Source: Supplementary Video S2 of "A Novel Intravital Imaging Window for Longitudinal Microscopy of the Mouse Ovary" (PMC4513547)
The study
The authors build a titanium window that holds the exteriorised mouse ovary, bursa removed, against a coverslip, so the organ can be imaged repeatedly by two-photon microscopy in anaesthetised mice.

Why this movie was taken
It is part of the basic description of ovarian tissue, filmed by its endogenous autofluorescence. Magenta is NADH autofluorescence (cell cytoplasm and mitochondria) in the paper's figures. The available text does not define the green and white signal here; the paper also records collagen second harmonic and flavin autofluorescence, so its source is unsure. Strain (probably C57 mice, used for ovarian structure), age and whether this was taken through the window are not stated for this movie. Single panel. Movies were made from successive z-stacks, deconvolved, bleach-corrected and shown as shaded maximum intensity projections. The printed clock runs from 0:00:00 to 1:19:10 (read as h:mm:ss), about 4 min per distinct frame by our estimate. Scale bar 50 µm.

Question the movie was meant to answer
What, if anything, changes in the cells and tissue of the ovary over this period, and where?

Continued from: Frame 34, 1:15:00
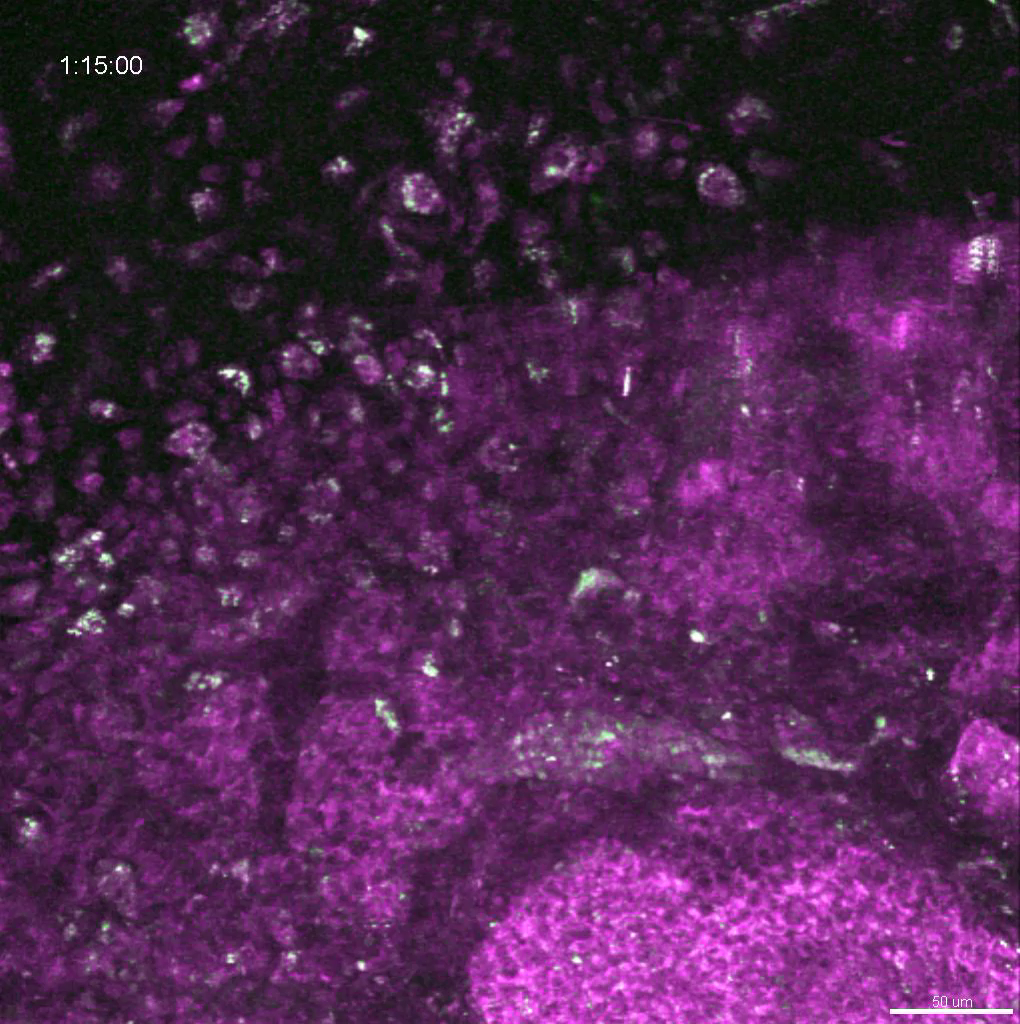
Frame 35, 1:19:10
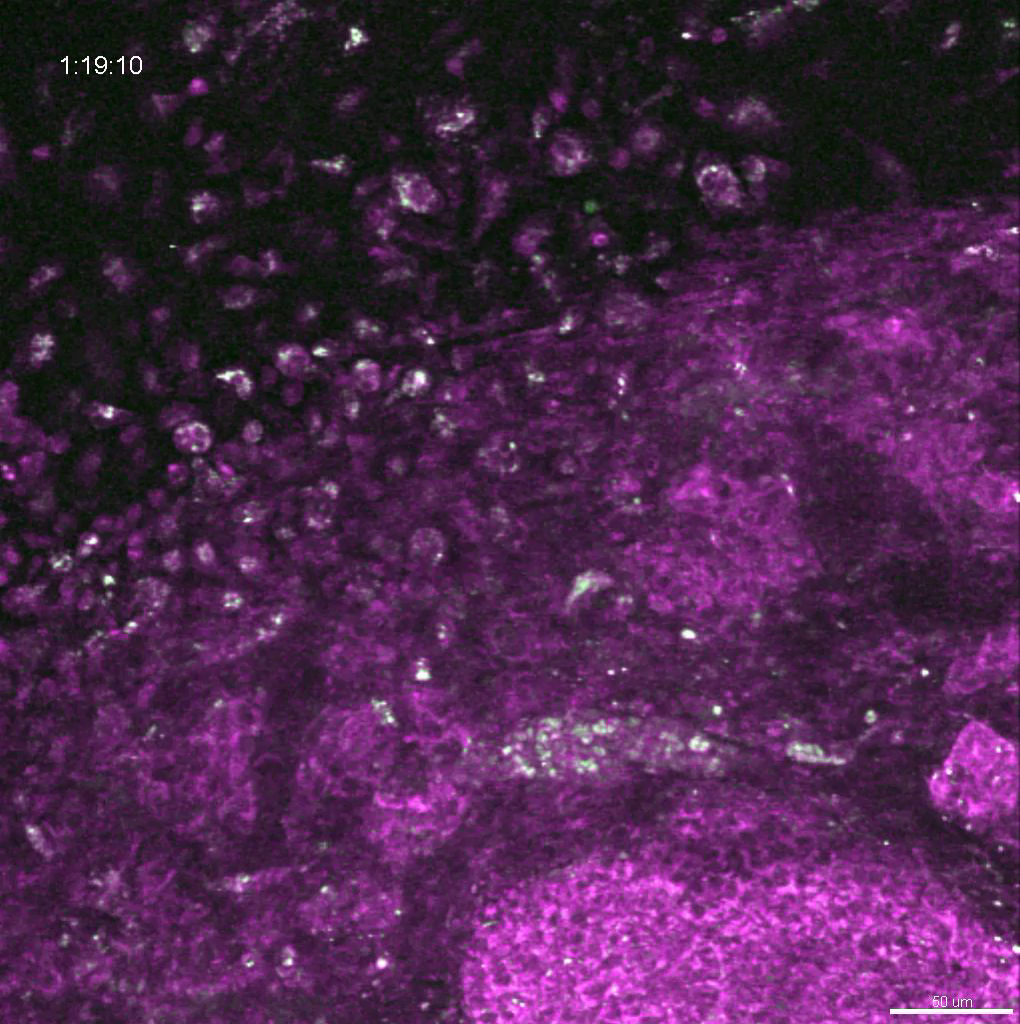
The ovary has settled in a new position: the combed granules have become compact again, yet the stroma still reaches into the loose-cell zone on the shifted flank, where its edge now resolves into fine parallel strands, probably flattened stromal cells or surface connective tissue. Deep granules moved only about 4–5 µm. On the other flank, packed small cells reappear and several granular clusters vanish, which fits a change of tilt or depth better than cell migration or death.

The band beside the large lobed body now shows dozens of rounded granules of the second signal, a few micrometres each, and is about half again as strong in NADH as the stroma around it. Storage-laden cells, perhaps macrophages or remnants of an atretic follicle, would fit. A vessel packed with blood cells is not excluded, though most of these bodies look small for leukocytes.

Among the loose cells, one granular cell moved about 7 µm farther as it changed from irregular to round around its dark nucleus, while its large neighbours moved about 2–4 µm, so it is probably crawling. A second also rounded up, though recovery from motion blur could contribute. Over the whole movie, only these loose cells clearly remodelled; no follicle visibly grew or ruptured.

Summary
The ovary pairs an anchored compartment of follicles, gland-like tissue and stroma with a looser one of mobile granular cells. NADH autofluorescence outlines both through their cytoplasm. The granular cells crawled and reshaped independently, usually below 1 µm/min and briefly near 2 µm/min. Between 0:00 and 0:58, two large neighbours travelled roughly 35–40 µm in opposite directions, one toward the stroma and one away; the first shifted again, by about 13 µm on a new course, after 1:10. They are probably macrophages, though no marker confirms this. Small NADH-bearing cells in the middle of the loose zone fell to about half between 0:33 and 0:58.

Between neighbouring frames, stromal landmarks mostly moved a few micrometres or less, while the stromal edge retreated and new structures appeared, best explained by a gradual tilt or change in depth. By 0:20 the large NADH-rich mass looked two-lobed; by 1:10 it looked nearly continuous. Its cells, spaced about 9 µm apart, fit granulosa cells of large follicles better than a corpus luteum. The organ began to slip by 1:10, shifted abruptly at 1:15 and had settled by 1:19. No follicle visibly grew or ruptured.

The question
The movie's opening title is "Dynamic remodeling of ovarian tissue", and it supports this in part. The change that belongs to the cells themselves lies in the loose zone outside the compact stroma: neighbours move in opposite directions and change shape separately, which shared drift cannot produce. Follicles and stroma keep their arrangement, as expected over 80 minutes. The moving edge, the changing lobes and the newly exposed structures mostly report displacement of the ovary, which the 1:15 and 1:19 frames make plain. Within the stroma, real change therefore cannot be cleanly separated from a new viewing depth. The movie does not identify the motile cells or the second signal.

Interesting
The band beside the lobed mass began darker in NADH than the stroma, equalled it by 0:58 and exceeded it by half at 1:19, when bodies of about 2–5 µm filled it. Because it brightened gradually, before the organ shift as well as after, tissue entering the projected depth is the simplest reading. Storage-laden cells or a vessel filling with stalled blood cells are both possible. Confidence is low; an intravenous dextran with fast line scans would decide.

At 1:15 the loose cells hardly shifted while the stroma slid beside them, so they may lie in a separate layer over the ovary. The bursa is removed for the imaging window, and in injured liver and lung cavity macrophages gather on the organ surface without entering it [PMC8129080]. A similar gathering here is a guess with low confidence, since the movie's preparation is not stated; a reporter for peritoneal macrophages, compared with an unoperated ovary, would test it.

The granular cells carry the second signal inside them, sometimes around a dark nucleus. They may be macrophages storing lipofuscin after clearing follicle or luteal debris. In mouse ovaries, autofluorescent giant cells with lipofuscin, derived from macrophages, are absent at 6–12 weeks and present from 9 months [PMC12185119], so the animal's unstated age matters. That the granules are intracellular is fairly sure; their identity is not. Emission spectra or lifetimes, F4/80 staining and comparison of young with old ovaries would help.

